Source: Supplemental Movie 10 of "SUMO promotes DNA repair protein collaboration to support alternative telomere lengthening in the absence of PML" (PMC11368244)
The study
The authors work with human U2OS cancer cells, which maintain telomeres by alternative lengthening (ALT), and with a PML knockout line that lacks PML bodies. They use a chemical dimerizer to bring chosen proteins together in living cells and ask what SUMO and DNA repair proteins do without PML.

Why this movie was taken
It tests how the repair helicase BLM behaves when joined to a synthetic hexamer, HOtag3, rather than to a telomere protein. A PML knockout U2OS cell expresses mCherry-eDHFR-BLM and 3xHalo-GFP-HOtag3; the dimerizer (TFH) links eDHFR to Halo and was added after the first time point. Left panel: composite, BLM magenta and HOtag3 green; middle: BLM (mCherry); right: HOtag3 (GFP). The clock runs from 3.528 to 130.648 min over about 20 frames. The white box was drawn by the authors to mark a region. Scale bars 5 µm.

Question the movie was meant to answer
How are BLM and HOtag3 distributed in the cell before and after the dimerizer is added, and does this change over time?

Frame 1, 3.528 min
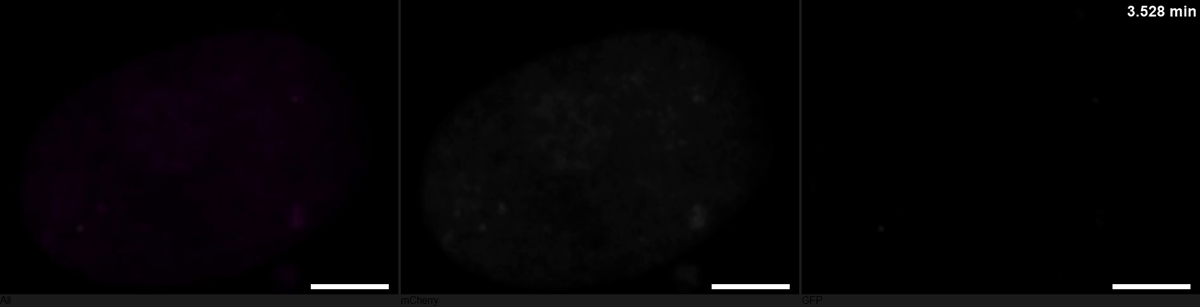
This PML knockout nucleus holds BLM and the HOtag3 scaffold as two proteins not yet linked, because the dimerizer is added only after this time point. BLM is a RecQ helicase that unwinds DNA and, with TOP3A and RMI1/2, resolves recombination intermediates. In ALT cells it normally concentrates with telomeres in PML bodies and supports telomere synthesis there. HOtag3 is a coiled-coil that assembles into hexamers, so with three Halo tags per subunit each hexamer could offer about 18 docking sites. TFH should couple these to eDHFR on BLM, testing what happens when BLM is made multivalent without a telomere anchor.

For now BLM is spread at low level through the nucleoplasm, with a few compact foci, a brighter body just over 1 µm long near the lower right nuclear edge, and a mesh-like patch. The patch is probably a nucleolus: BLM is known to enter nucleoli and help rRNA transcription (PMC5042399), and in the paper's BLM–TRF1 movie the same fusion fills several lobed domains before dimerizer. No nucleolar marker confirms this, and the nearby BLM-poor area is unidentified. The foci could be telomeres, damage sites or overexpressed aggregates, but cannot be PML bodies.

HOtag3 is almost undetectable apart from a few specks, so its pool is dilute. It may be mostly cytoplasmic, as in the paper's Rad52–HOtag3 movie, where it starts outside the nucleus. Two specks lie on BLM foci, but such faint signals could be autofluorescence or pre-existing aggregates, so they are not evidence of recruitment.

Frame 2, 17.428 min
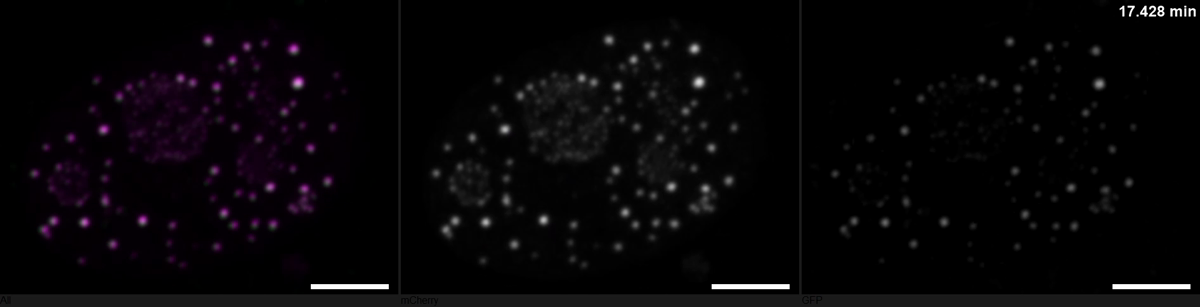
Linking BLM to the hexamer has gathered both proteins into dozens of small, round foci across the nucleoplasm within at most 14 minutes. BLM and HOtag3 mark the same foci, and the small, same-direction offset between them, under 0.1 µm, is probably channel misalignment. BLM between foci falls by roughly 60%, so its foci form at least partly by condensing the existing pool. HOtag3 was too dim to map beforehand, so its foci could come from a dilute nuclear pool or from hexamers entering from the cytoplasm with BLM.

A hexamer coated with BLM needs further contacts to grow. BLM self-association, or its binding to SUMO and DNA, could cross-link the hexamers. Round shapes fit phase-separated condensates, but no fusion has been seen, and foci could have nucleated on DNA. One group is different: near the lower right nuclear edge, where the bright BLM body lay, several foci are packed into an irregular cluster, so pre-existing BLM there may have seeded them.

The mesh-like patch is now one of several rounded domains holding fine BLM grains with weak HOtag3, some beaded at the rim. This strengthens the nucleolus reading; dense nucleolar material may keep clusters small. The BLM-poor area remains nearly free of both proteins.

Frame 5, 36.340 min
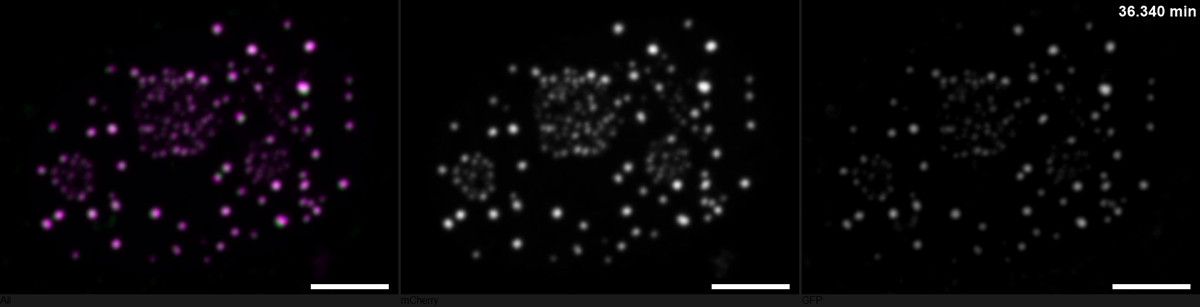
BLM–HOtag3 foci are now coarsening, both by fusing and by taking up more protein. In the upper nucleoplasm, two neighbouring foci approach, form one elongated body and round into a single brighter focus. A second, smaller pair near the largest nucleolus-like domain does the same. Each merger takes about 12 minutes, coarsely sampled. This supplies the fusion missing earlier and favours liquid-like condensates over solid aggregates, though slow rounding would suggest a viscous interior. Most foci stay separate, probably because chromatin limits how often they meet. Foci that touch no neighbour still gain about 60% in both BLM and HOtag3 while the BLM haze between foci nearly halves, so capture of soluble protein is a main source of growth. The irregular cluster near the lower right edge loosens into separate round foci.

Inside the nucleolus-like domains, BLM's hazy mesh resolves into many discrete grains, and HOtag3 becomes clearer in them. BLM there is therefore being drawn into the same assemblies, only later. The hexamers may enter slowly, or BLM may be held by rDNA. The grains stay small and crowded, as expected if dense nucleolar material restricts their merging.

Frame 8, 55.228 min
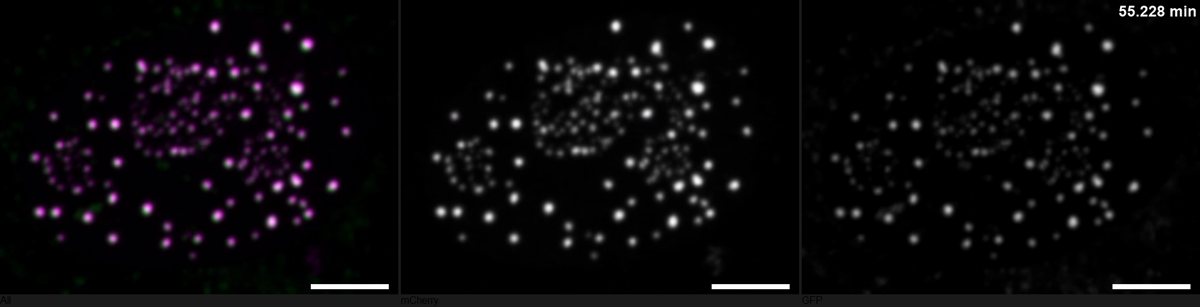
BLM–HOtag3 assemblies keep coarsening in two ways: fusion where neighbours meet, and steady uptake everywhere else. Foci that touch nothing still gain about 20% in BLM and 35% in HOtag3 over this interval. Near the right-hand nucleolus-like domain, two foci join into one elongated body within about 6 minutes, and it is still oval roughly 12 minutes later. That supports a viscous, slowly relaxing interior, although tethering to chromatin could also hold the shape. Closeness alone is not enough: two neighbours beside the same domain drift apart without fusing, perhaps because they lie at different depths or are carried by separate chromatin.

The nucleolus-like domains change most. Their residual BLM haze thins as grains become brighter, more widely spaced and, in the smaller domains, biased toward the rim. Some grains form short rods, probably incomplete mergers or chains along a constrained path. HOtag3 is easier to see in the grains and also begins to show faintly in the cytoplasm. Its supply is therefore probably still growing, through continued synthesis and entry, though a change in detection or display gain cannot be excluded. The BLM-poor area still excludes foci.

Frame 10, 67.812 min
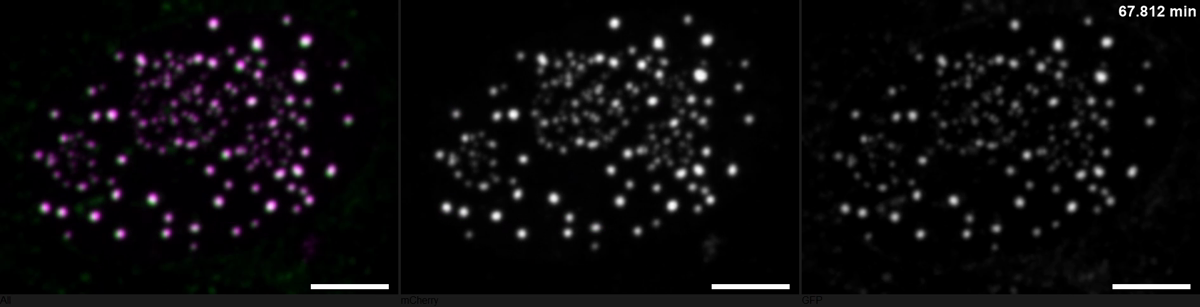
The BLM–HOtag3 system is entering a slower phase for BLM but not for HOtag3. Most nucleoplasmic foci keep their neighbours, and isolated ones gain only about 5% in BLM, as expected with little BLM left between them. Yet the same foci gain about a quarter in HOtag3, and HOtag3 also rises in the cytoplasm. Scaffold is therefore probably still being made and entering the nucleus, shifting the foci toward more hexamer per BLM; unequal detection gain could exaggerate this. The focus formed by fusion near the right-hand nucleolus-like domain is still slightly oval roughly 24 minutes after joining, and the bright focus beside it stays separate. This again fits a viscous interior or chromatin tethering.

The remaining rearrangement is mostly in the nucleolus-like domains. At the lower rim of the largest, three beaded grains become two as the middle one joins its outer neighbour into an oval body, so BLM there can still merge. However, two of the short rods resolve into separate grains instead of rounding up. Those rods were therefore probably chains of closely packed grains rather than incomplete mergers, perhaps lined up along rDNA or confined by dense material. Another rod remains elongated, so both explanations may apply.

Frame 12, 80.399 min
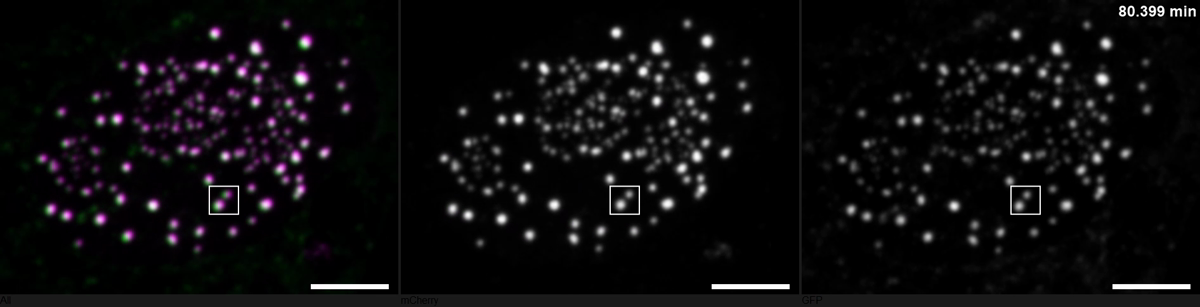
BLM–HOtag3 foci are now meeting by slow drift, while isolated foci grow only modestly, by about 5 to 10% in both proteins. In the authors' box, a small focus moves toward a larger one, closing from about 1.3 to 0.9 µm within 6 minutes. It then holds that distance, and the two remain distinct in both BLM and HOtag3. Approach is therefore not smooth: chromatin may move the foci in steps and then hold them apart, or they may differ in depth.

At the right side of the nucleus, another pair goes further. A dim focus closes steadily on a brighter neighbour until both form one elongated body, which could be early fusion or only contact, since it has not rounded.

Other close neighbours, including a pair near the lower nuclear edge, stay about 1 µm apart throughout. The grains in the nucleolus-like domains largely keep their pattern, and the short rod and oval body there still have not rounded, as expected for viscous or confined assemblies.

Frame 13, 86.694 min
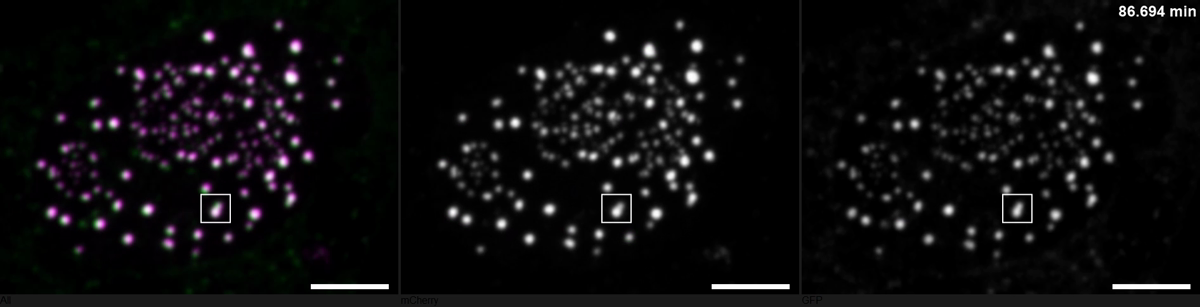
The boxed BLM–HOtag3 pair has now joined: after stalling about 0.8 µm apart, the two foci form one elongated body in both BLM and HOtag3 within about 6 minutes. A large, lasting depth difference is therefore unlikely. Contact seems to be the slow step, with chromatin probably holding the foci apart until a favourable movement lets their surfaces meet. The body has not rounded, so mixing is not yet shown.

The nucleus itself may have helped. Foci on its right side shift about 1 µm inward while those on the left barely move, shortening the pattern by about 5%. That suggests deformation or slight tilting, which could push neighbours together.

At the right side, the pair already in contact becomes slightly more compact but stays oblong, favouring slow fusion over a passing touch. Just above it, a small focus closes on a brighter neighbour until they nearly touch, still resolved. The nucleolus-like grains largely keep their arrangement.

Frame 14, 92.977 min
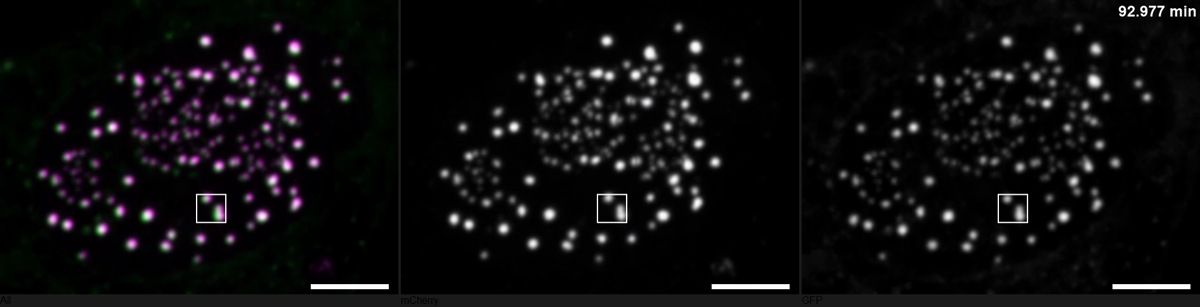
The boxed BLM–HOtag3 pair remains joined but has not relaxed into a sphere. It is still about 1 µm long, though its narrow end has filled out, so the body now looks more like an even rod than a pear. That could be material spreading through a widening neck or simply a change in orientation. The sideways offset of BLM from HOtag3 resembles that in other foci, so it does not show the proteins separating.

The earlier inward shift partly reverses as foci on the lower right move outward by about 0.5 µm. The pair's survival argues for adhesion rather than temporary squeezing. A third focus above it also approaches, from about 1.5 to 1.2 µm, without contact.

At the right side, the contacting pair becomes a shorter, smoother oval, strengthening the case for slow fusion. Nearby, a dim focus now merges visually with a bright neighbour as a teardrop, either early fusion or overlap. The nucleolus-like grains largely keep their arrangement.

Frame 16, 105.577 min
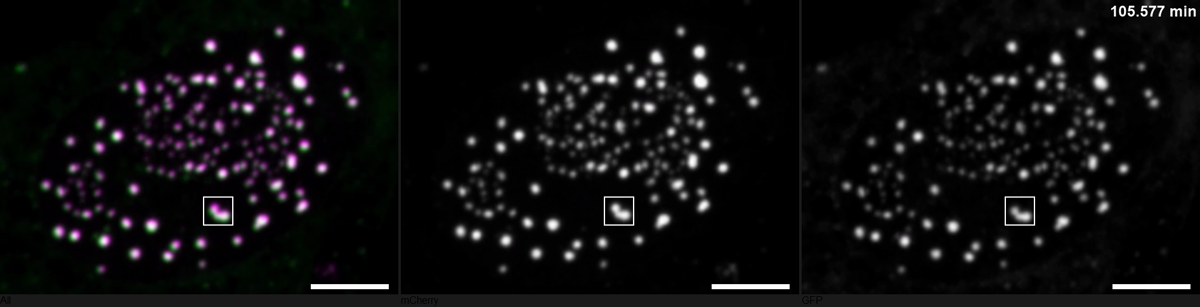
The boxed BLM–HOtag3 body has captured its third neighbour. The joined pair first swings by roughly a quarter turn, from upright to nearly lying flat, while staying joined. The third focus then closes the remaining gap of about 1 µm and attaches at the nearer end, leaving one bent body in both BLM and HOtag3. Such reorientation argues against rigid anchoring of the pair to chromatin, though a flexible tether remains possible. Because the pair is still elongated about 19 minutes after joining, slow internal relaxation now looks the better explanation for its shape.

Toward the lower right, a small focus also joins a bright neighbour as an oblong body. By contrast, the close pair near the lower nuclear edge narrows slightly, then separates again to about 0.8 µm, so proximity still does not guarantee fusion, probably because surrounding chromatin keeps the two apart or they differ in depth. The nucleolus-like grains largely keep their pattern, as expected under confinement.

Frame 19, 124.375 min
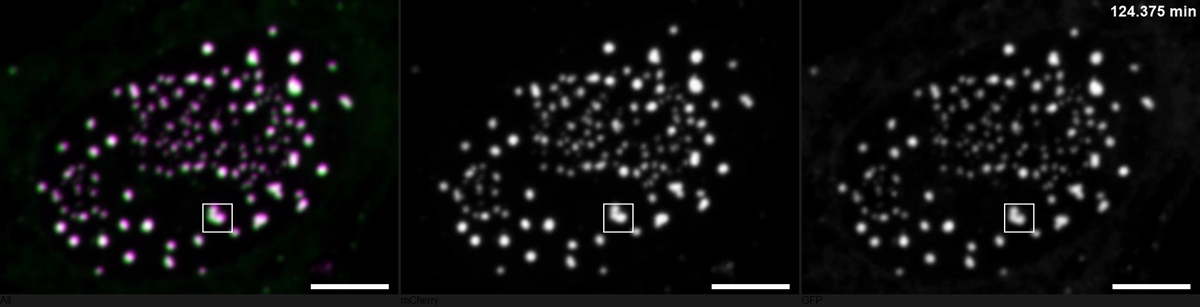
BLM–HOtag3 bodies are still joining late in the movie, but none of the new ones has rounded up, so contact now outpaces relaxation. At the far right of the nucleus, two foci about 0.8 µm apart become one body within about 6 minutes. It first looks compact, then like a rod, more likely a change in orientation than re-separation. Below the right-hand nucleolus-like domain, a small focus closes on a bright oval neighbour and joins it after about 12 minutes as a three-cornered body.

The boxed three-part body stays bent and then folds into a tighter L, still lobed about 19 minutes after the third focus was seen attached. It behaves as joined but flexible units, so adhesion is clear while full mixing is not. A viscous or gel-like interior, or DNA held within each lobe, could explain this.

Other close neighbours remain separate. One nucleolus-like grain cluster briefly opens into a V and compacts again, suggesting confined jostling rather than lasting fusion.

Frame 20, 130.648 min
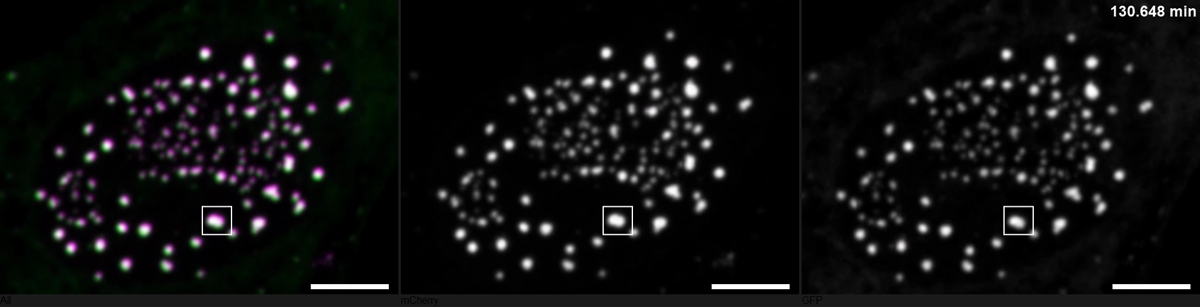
The boxed BLM–HOtag3 body has finally lost its lobes: the folded L becomes one compact, filled oval of about 1.2 by 0.8 µm in both proteins, about 25 minutes after the third focus was seen attached. My earlier view of joined but flexible units now looks more like a stage in slow coalescence. Surface tension probably pulls material into the bends against a viscous interior, as BLM–HOtag3 bonds break and re-form. A folded body seen end-on could look similar, and this is the last frame, so complete mixing remains unproven.

Relaxation is not uniform. The three-cornered body below the right-hand nucleolus-like domain fills in slightly but keeps its corners, and the rod above it stays elongated. The lower-edge pair and most nucleolus-like grains remain separate, consistent with confinement.

Over two hours, the dimerizer has thus turned dispersed BLM and weak HOtag3 into lasting shared condensates that formed fast, then grew by continued protein uptake and occasional fusion. Since 17 min, foci that never touched a neighbour have gained about twofold in BLM and nearly fourfold in HOtag3, so the scaffold's share has probably risen. HOtag3 is now also visible in the cytoplasm, more strongly than between the nuclear foci.

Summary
In this PML knockout nucleus, BLM begins as a nucleoplasmic pool with a few foci, a bright body near the nuclear edge and a mesh-like, probably nucleolar patch, while HOtag3 is almost undetectable (3.5 min). The dimerizer couples BLM to hexamers carrying many docking sites. By 17.4 min both proteins share dozens of round foci and BLM between them has fallen by about 60%. Further contacts, perhaps BLM self-association or binding to SUMO or DNA, probably cross-link the hexamers, but the movie does not identify them.

Growth then continues in two ways. Foci that never touch a neighbour gain about twofold in BLM, mostly before 68 min, and nearly fourfold in HOtag3, which keeps rising to the end. Others fuse, from before 36 min. In the authors' box, two foci approach at 80 min, join by 87 min, capture a third by 106 min and fold into a compact oval by 131 min. This fits viscous condensates whose meetings chromatin probably limits, as simulated for nucleoli (PMC8613291). Inside the nucleolus-like domains, BLM resolves more slowly into small grains that mostly stay separate.

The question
Before dimerizer, BLM is mainly diffuse with a few foci, and HOtag3 shows only faint specks (3.5 min). Afterwards, both concentrate in the same nuclear foci (from 17.4 min). These persist to 130.6 min and change by protein uptake and fusion, the latter most clearly in the box at 80.4, 86.7, 105.6 and 130.6 min. HOtag3 also appears faintly in the cytoplasm from about 55 min.

The movie answers the question clearly for BLM and for the shared foci, but only partly for HOtag3, whose starting pool is too dim to map. In the paper's Rad52–HOtag3 movie it starts mainly cytoplasmic. The first 14 minutes are sparsely sampled. One cell without a no-dimerizer control, telomere marker or DNA marker cannot establish typical behaviour or where foci nucleate.

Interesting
1. HOtag3 keeps loading after BLM levels off, so the foci probably become richer in scaffold. New HOtag3 may be made and enter the nucleus, since the cytoplasm brightens too. I am confident that the displayed signal rises, less so of the cause, because gain changes are not excluded. Test with calibrated intensities, cycloheximide and a no-dimerizer control. In the nucleolus-like domains grains stay small; their HOtag3-to-BLM ratio resembles that of equally dim foci until about 68 min and is about 20% lower at the end, so reduced HOtag3 loading there is only a weak, late trend.

2. Joined bodies round at very different speeds: the boxed body becomes compact in about 25 minutes, while others stay angular or elongated. Interiors may be viscous, or DNA may tether lobes. The slow relaxation is fairly certain, its cause is not. Test with half-bleach FRAP, fast 3D imaging and chromatin labelling.

3. A BLM-poor area below the largest domain excludes foci throughout. It could be dense chromatin or even a true nucleolus, which would challenge my labelling of the mesh-like domains. That labelling gains support from the paper's BLM–TRF1 movie, where BLM fills several lobed domains before dimerizer, but Rad52 in its HOtag3 movie avoids rounded nuclear areas that look like nucleoli. Exclusion is clear, identity speculative. Test with DNA, fibrillarin and nucleophosmin markers.

